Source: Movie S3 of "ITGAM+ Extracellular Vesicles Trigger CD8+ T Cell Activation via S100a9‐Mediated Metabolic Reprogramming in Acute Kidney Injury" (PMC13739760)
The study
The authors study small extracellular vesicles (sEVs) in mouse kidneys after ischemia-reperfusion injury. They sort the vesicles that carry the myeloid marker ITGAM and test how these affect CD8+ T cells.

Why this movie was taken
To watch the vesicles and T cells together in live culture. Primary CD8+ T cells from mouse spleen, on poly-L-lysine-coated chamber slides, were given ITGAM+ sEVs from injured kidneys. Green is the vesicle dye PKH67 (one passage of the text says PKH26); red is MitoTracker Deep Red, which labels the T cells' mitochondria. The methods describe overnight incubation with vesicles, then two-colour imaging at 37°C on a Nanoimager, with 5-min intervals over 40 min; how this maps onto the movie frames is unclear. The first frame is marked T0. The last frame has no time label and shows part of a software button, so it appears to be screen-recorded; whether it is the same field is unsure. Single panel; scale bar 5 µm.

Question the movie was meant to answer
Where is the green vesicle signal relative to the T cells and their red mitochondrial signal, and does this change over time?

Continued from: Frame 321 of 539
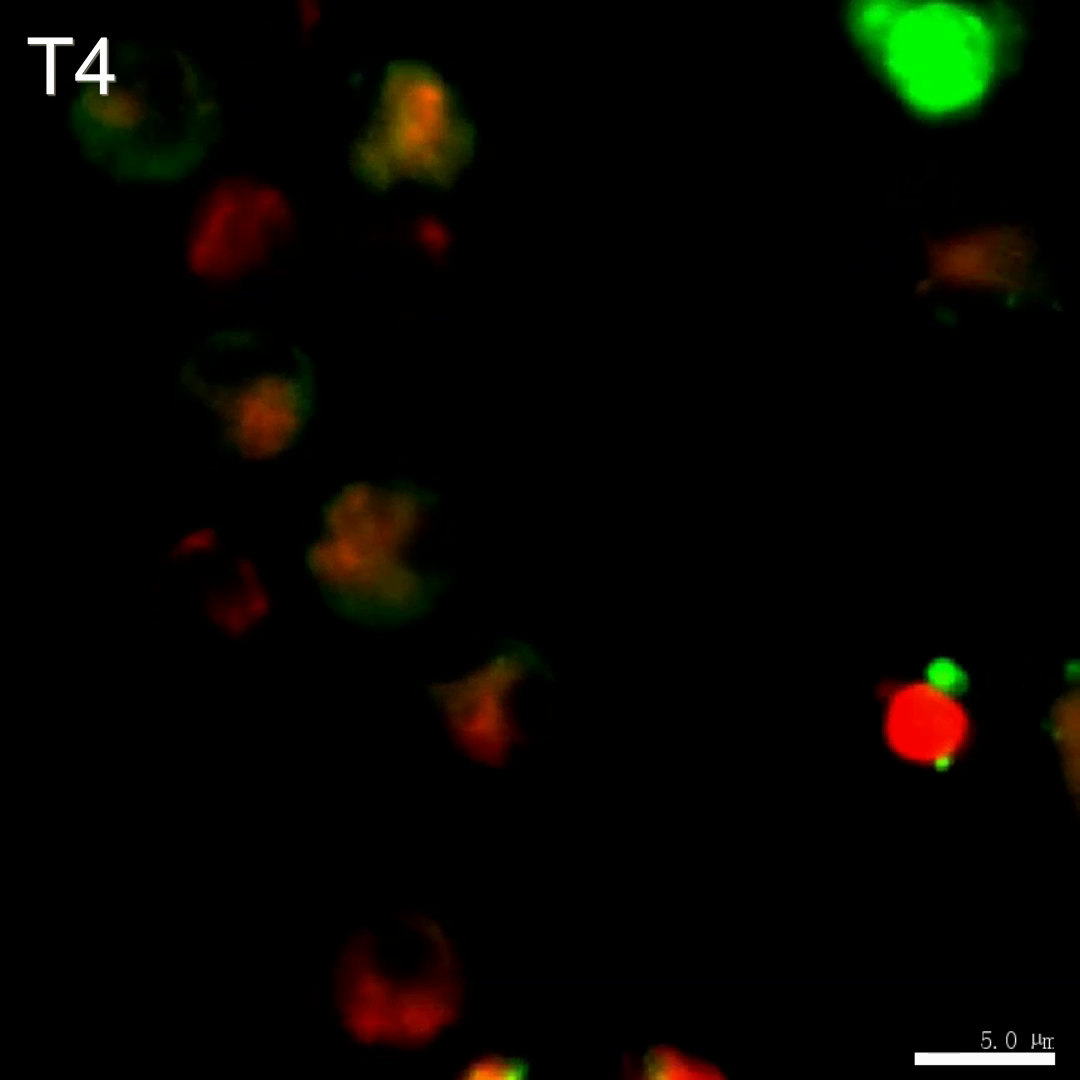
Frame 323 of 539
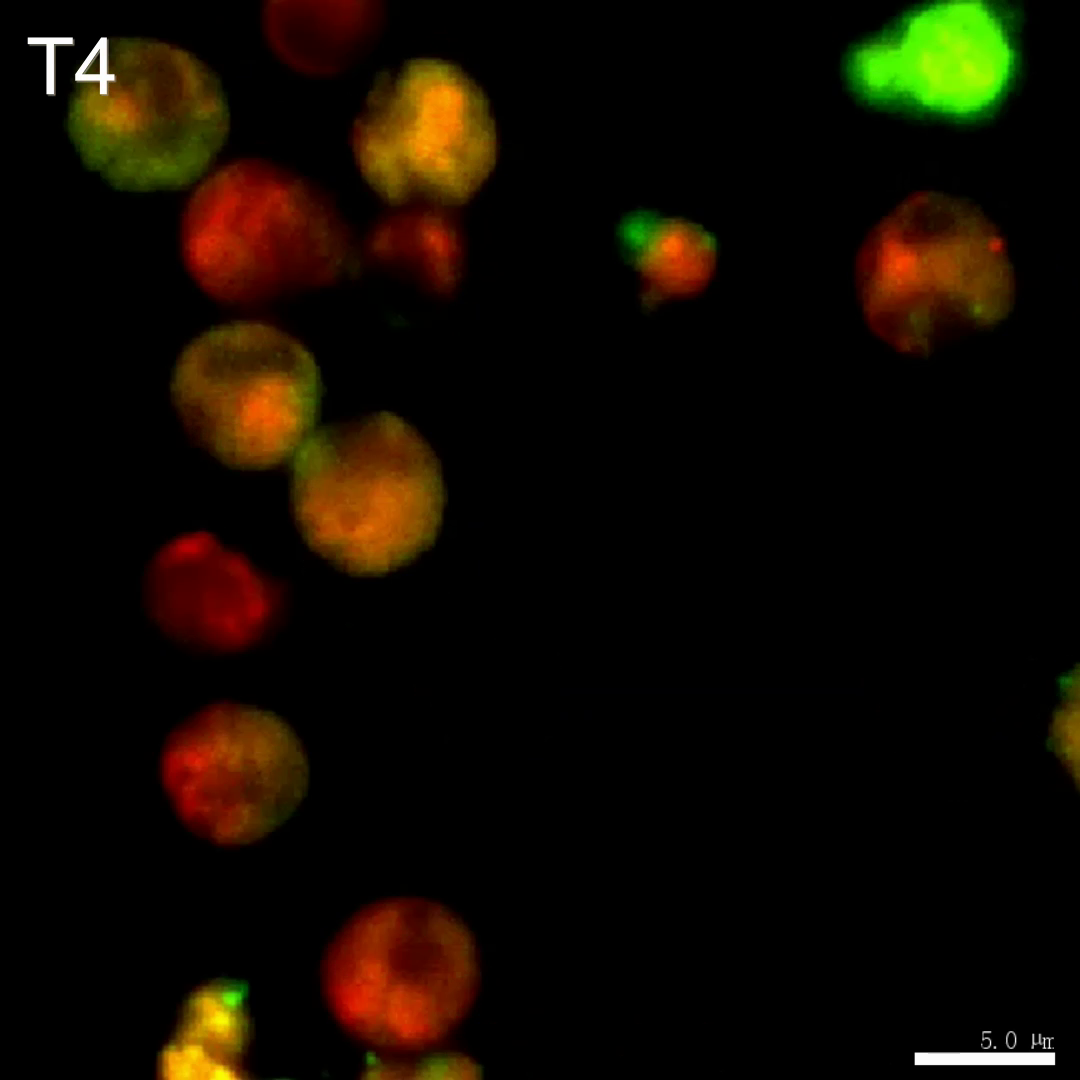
The T cells have not suddenly repolarised: another single-step cut restores MitoTracker across a field that largely matches. Weak PKH67 and MitoTracker brighten together, filling whole outlines about 5 µm wide, and two matched cells with very different starting brightness both gain PKH67 by roughly 3.5-fold. A change in display, illumination or focus therefore explains this better than vesicle uptake or mitochondrial recovery. The lobed body again opens the clip with red signal over half that of bright T cells, as in the previous clip.

The matched cells keep their own vesicle loads. Three PKH67-poor cells stay almost purely MitoTracker-positive beside strongly mixed ones, so dye has not evened out between them. Two cells keep their dark, probable nuclear spaces on the same side, showing that the thin remnants seen earlier were the brightest parts of intact cells.

One mixed-signal cell now lies about 2 µm away, touching its neighbour, with faint PKH67 at the contact; overlapping membranes could produce this without vesicle transfer. The MitoTracker-rich body is gone from beside the edge cell. A dimmer PKH67-capped body about 19 µm away could be it, adrift, but identity is unproven. Mixed signal still does not establish mitochondrial entry.

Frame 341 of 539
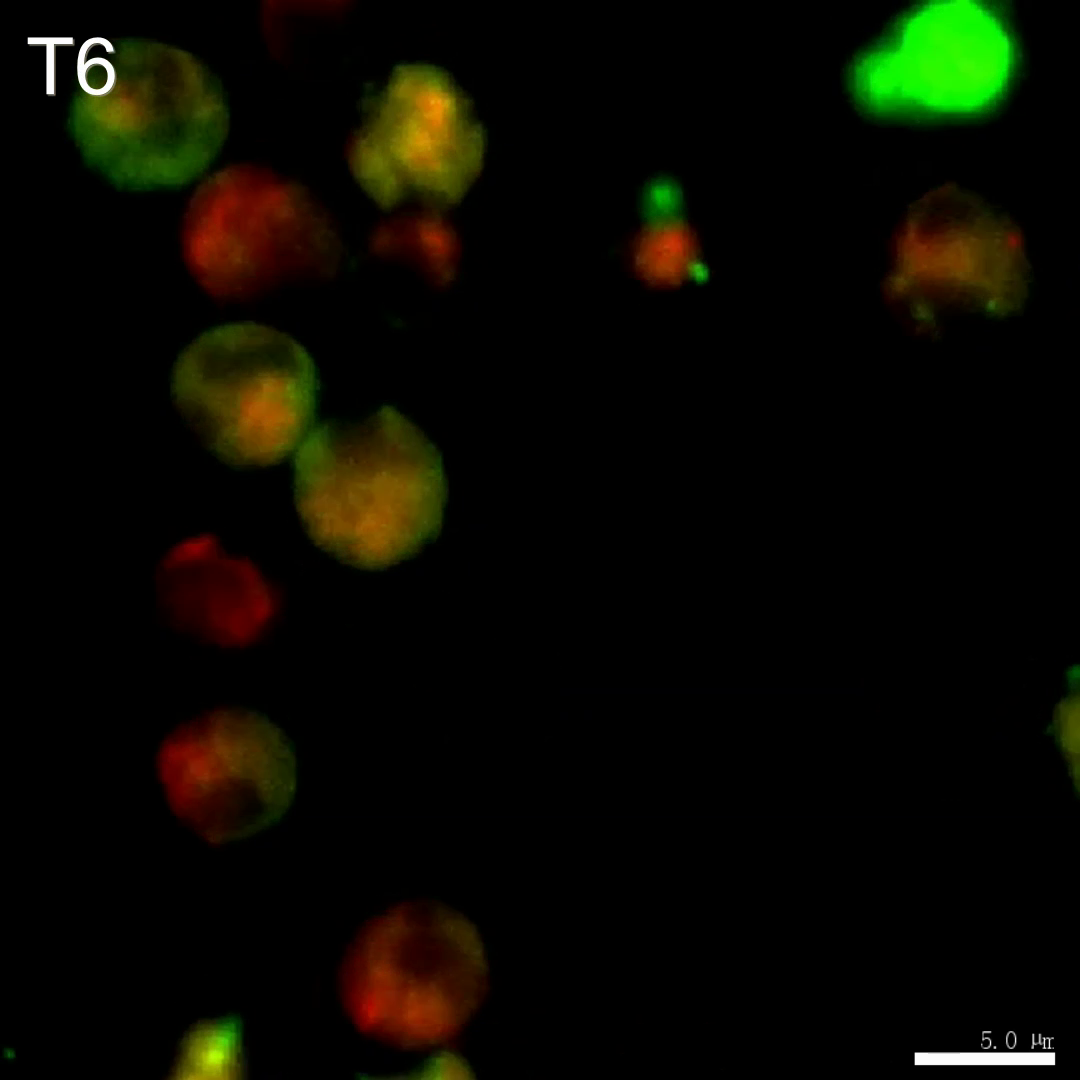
The small MitoTracker-rich body is seen turned, with its vesicle dye still attached. The opening image is held until just before this frame, then in one step its large PKH67 cap appears swung about 50° around it, and a punctum on the opposite flank has turned a similar amount in the same direction. Time was probably skipped, so the speed is unknown, but two clusters moving in step suggest tethering to one rolling body. They also recall the pair on the body lost from beside the edge cell, making it more likely that this is the same one, adrift. The cap now stands about 2 µm from the MitoTracker centre instead of 1.2 µm, so it is not moving into mitochondria.

MitoTracker drops by almost half across the field in the same step. A PKH67-poor cell loses about as much as PKH67-rich ones, which argues against vesicle-driven depolarisation. The touching pair now shows clearer PKH67 outlines, consistent with dye in membrane or outer cytoplasm, and stays in contact without visible transfer. The notched cell near the lobed body has shifted about 1 µm, but its puncta follow unevenly, so tethering is less clear there. PKH67-poor cells gain no obvious dye.

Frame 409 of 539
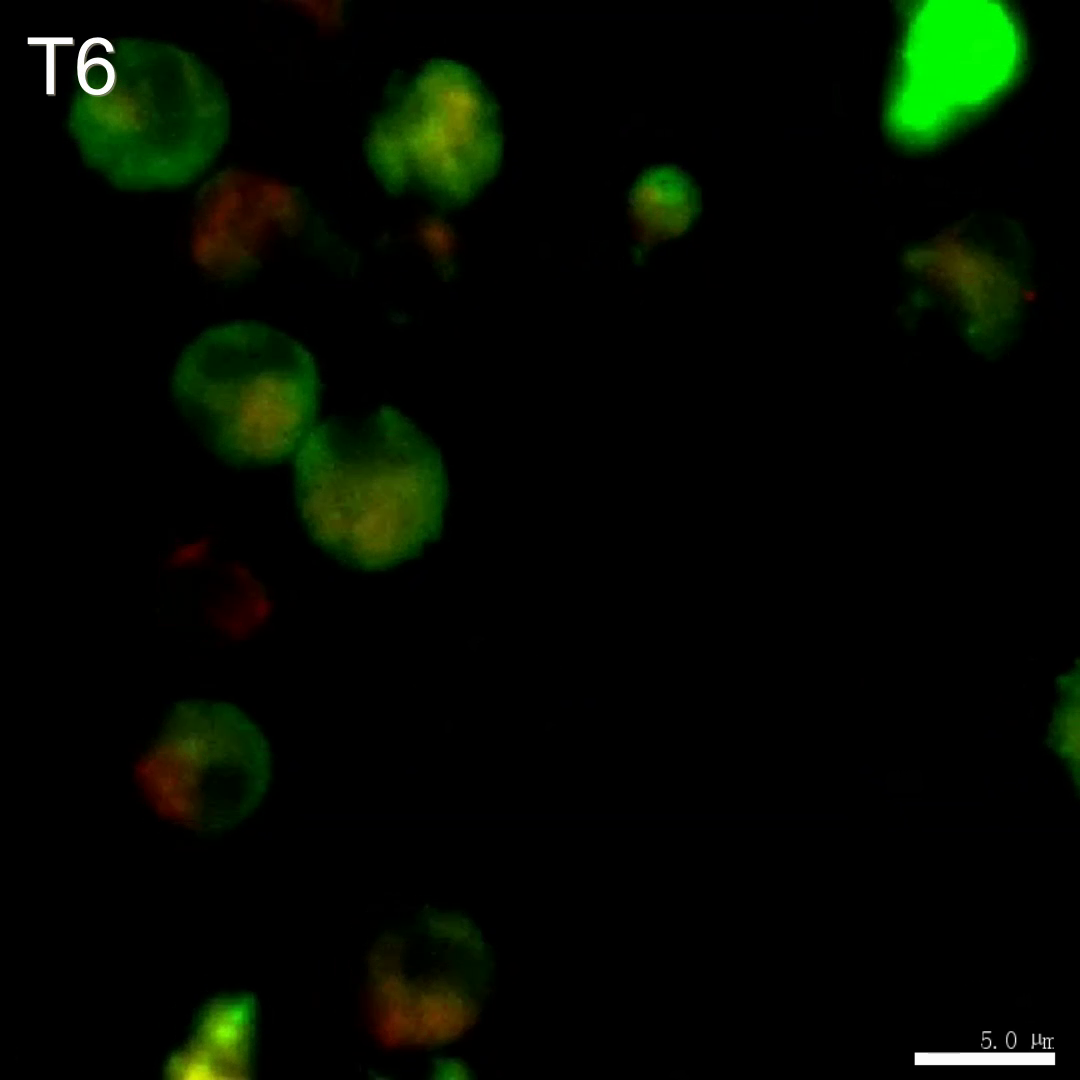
The small MitoTracker-rich body tips over with its vesicle dye attached. Its flank punctum fades first, then the PKH67 cap quickly swings from beside the body onto it, and both become one disc about 2.5 µm wide. The cap probably now lies above or below the mitochondrial signal, so this overlap is better explained by projection than by uptake.

The notched cell near the lobed body moves about 1 µm, and its rim puncta and a small MitoTracker spot turn together by roughly 30°. This restores the case for tethering there, which I had called uneven. The lobed body also rolls by about 40°.

MitoTracker keeps fading. One T cell near the field's lower edge, which had looked PKH67-poor, now shows a PKH67 rim around a probable nucleus, most likely unmasked rather than newly acquired. The cell below the touching pair loses MitoTracker yet reveals almost no PKH67, again arguing against vesicle-driven depolarisation.

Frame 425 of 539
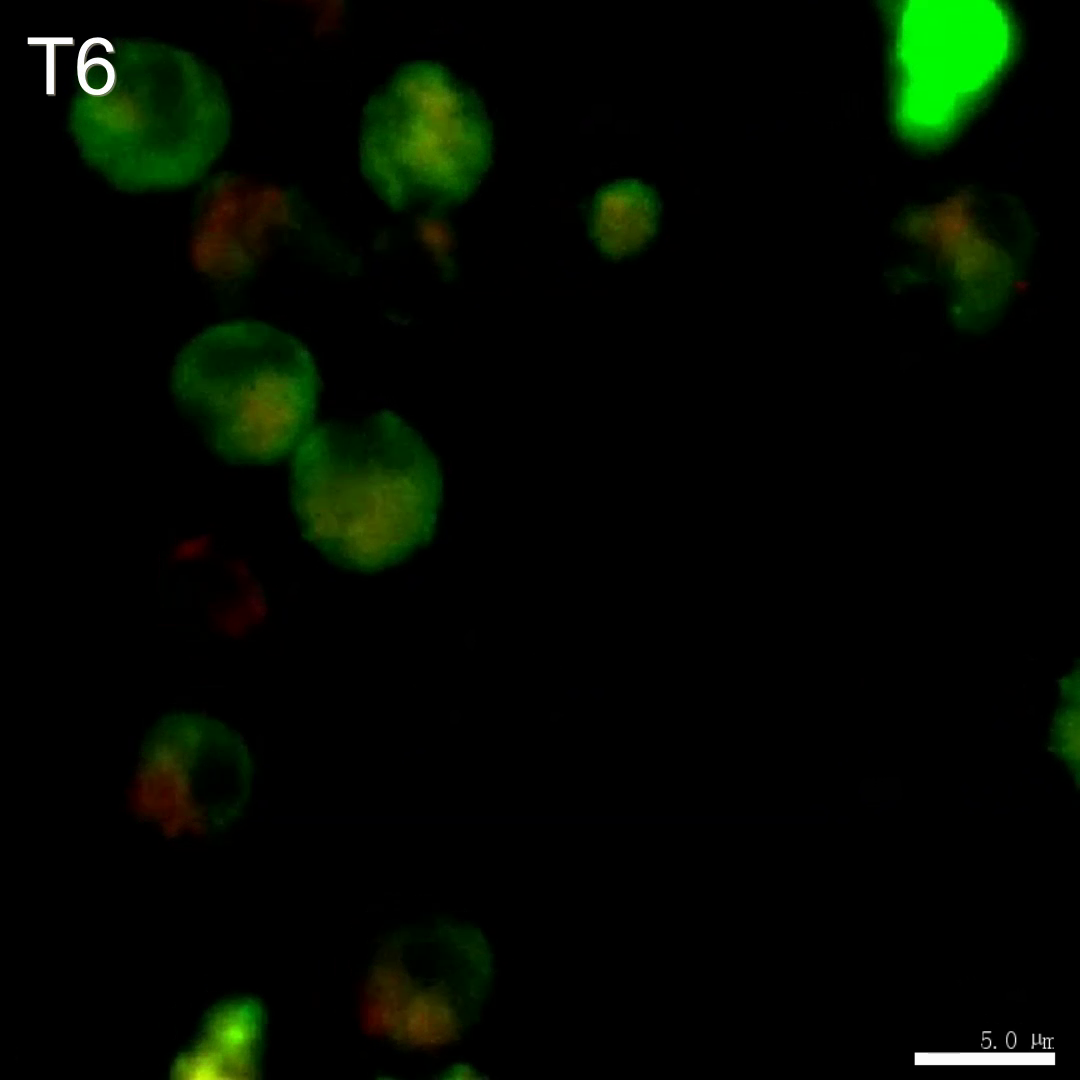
The small MitoTracker-rich body keeps rolling and drifts about 1.5 µm, and its PKH67 changes from an off-centre cap to a thin shell around a mitochondrial core. The cap loses its bright crest early, and a small tapered tip on the body vanishes only near the end. The cap is probably now seen nearly end-on, with some dye spread through the membrane, so the mixed centre still fits projection better than mitochondrial entry.

T cells turn independently. The one near the field's lower edge and the more isolated cell above it rotate about 20–30° in opposite directions, each keeping its mitochondria beside its dark nuclear space and PKH67 around it. That asymmetry looks like a stable feature of each cell. The notched cell shifts about 0.8 µm with its lowest PKH67 punctum following, again as if tethered.

The touching pair stays in contact almost unchanged, with no visible dye transfer. MitoTracker dims only slightly.

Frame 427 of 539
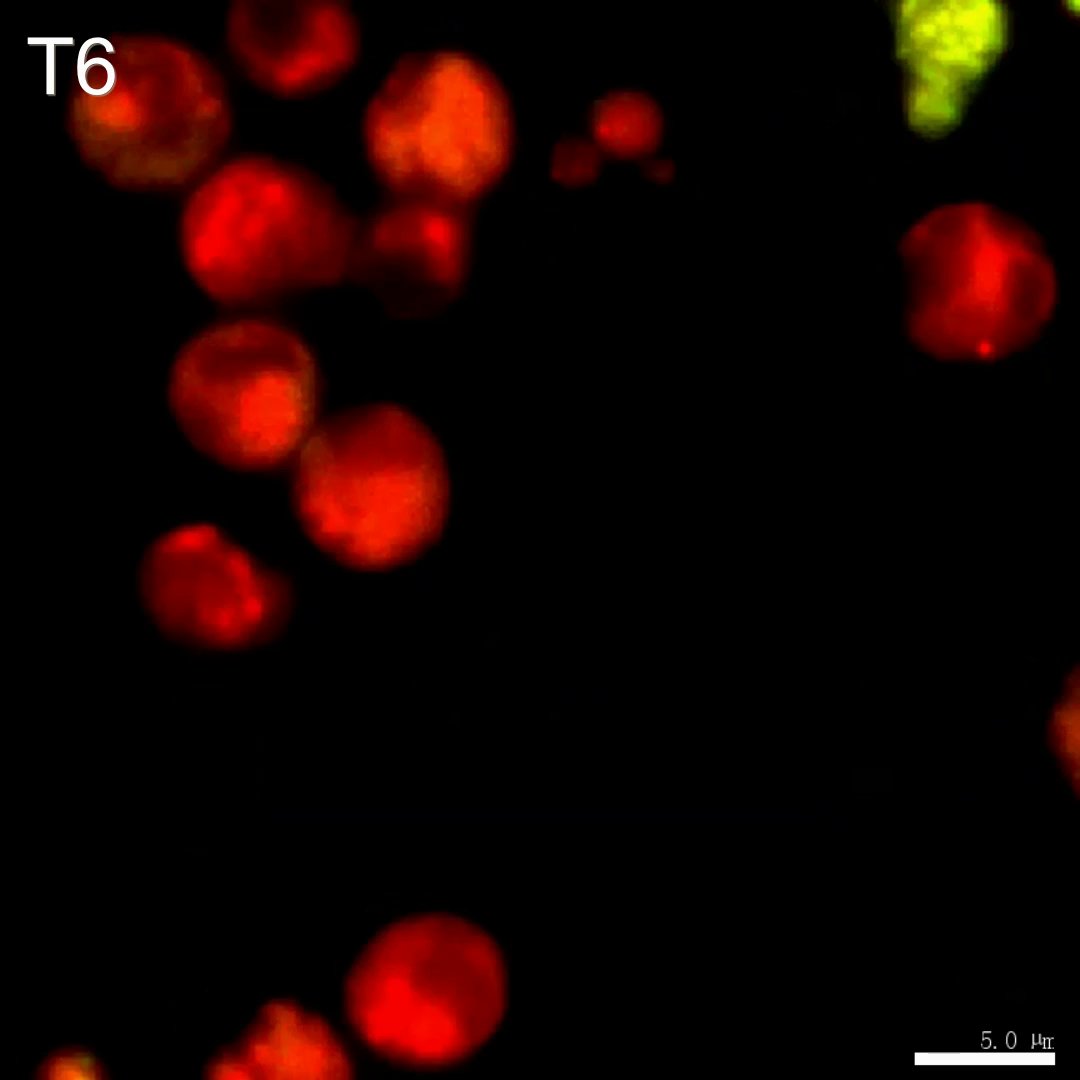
The T cells have not suddenly repolarised. This is another cut between acquisitions: in one frame step MitoTracker returns across a largely matching field while PKH67 falls. Two matched cells drop to about a quarter of their PKH67 together, so a change in display or illumination explains this better than vesicle dye leaving the cells. The dying-looking lobed body shows a granular mix of both signals, and its red now nearly equals that of bright T cells, a larger share than when earlier clips opened. It may be accumulating non-specific MitoTracker or autofluorescence as it deteriorates.

The touching pair stays in contact with its mitochondria on the same sides, and weak PKH67 survives at the contact. The cell below it, previously thin MitoTracker fragments, now shows a whole body with a bulge, so the fragments were an intact cell's brightest parts. The PKH67-richer cells still show a blend of both signals, but that does not show mitochondrial entry.

The isolated cell above the lower-edge cell is gone, probably only loosely attached. A small MitoTracker-positive body, about 3.3 µm from the rolling body's last position, has two dimmer neighbours but no visible PKH67 shell; its identity is uncertain.

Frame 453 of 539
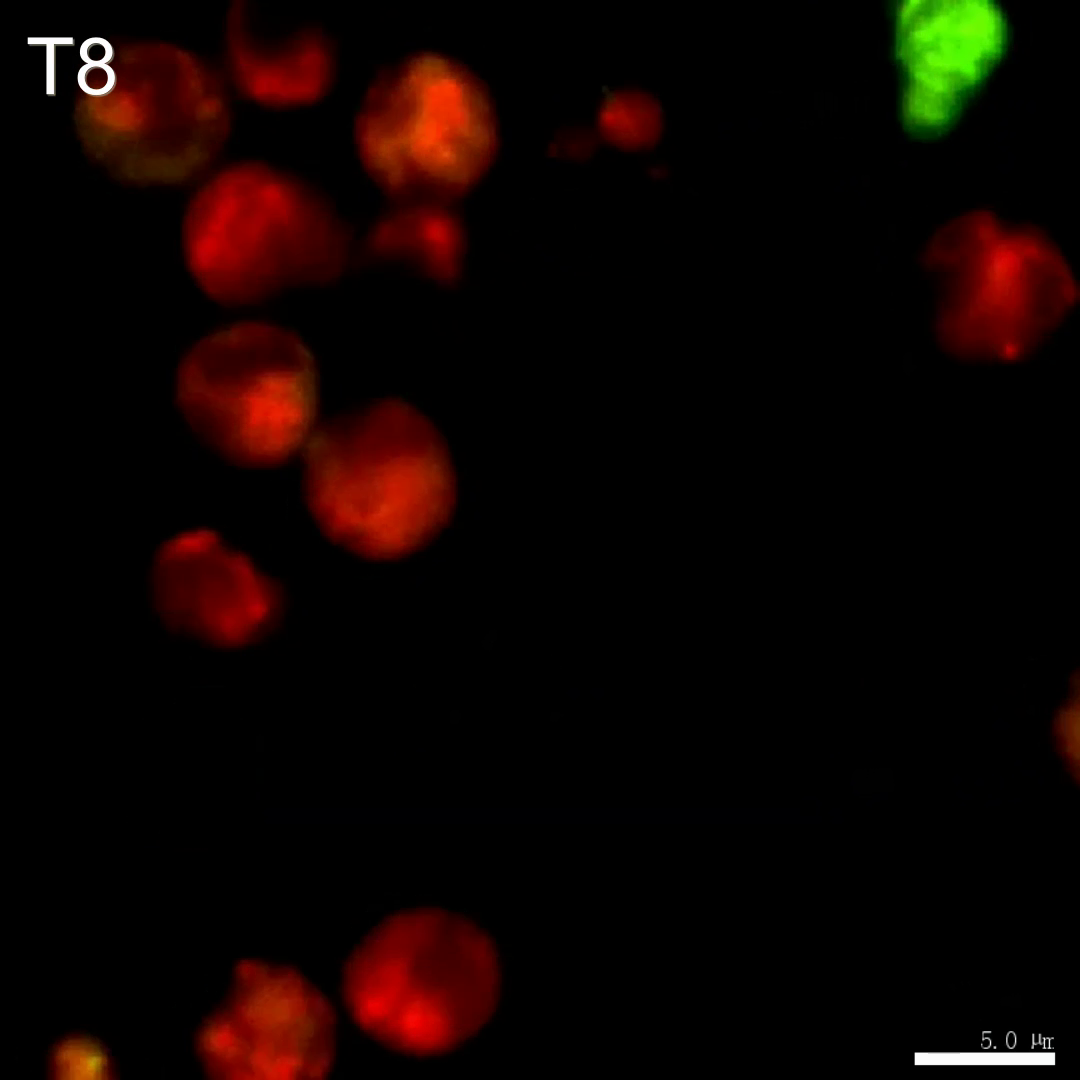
The T cells keep their vesicle dye while MitoTracker falls again, so the repeated loss of overlap still reflects red dimming. The opening image is held until just before this frame, then cells shift and MitoTracker drops by about a third in one step, so the speed of these changes is unknown. The dying-looking lobed body loses more than half of its red in that step, against about 30% in bright T cells, but stays PKH67-bright; its red signal is again the less stable one. The topmost cell thins to a crescent, and the bulge on the cell below the touching pair dims, probably because thin, weakly loaded cytoplasm drops out first. Slightly clearer PKH67 haze appears around the periphery of the mixed-signal cells, most likely unmasked rather than newly acquired.

The touching pair stays together, with faint PKH67 still at the contact and no visible transfer. The notched cell has shifted about 0.9 µm with a MitoTracker spot at its edge, but it has no clear rim puncta to test tethering. The knobbly cell at the lower edge has moved up to 1 µm into view, perhaps blebbing.

The T8 label arrives during the held image without any change in the cells, so the field shown just after the cut probably already belonged to T8.

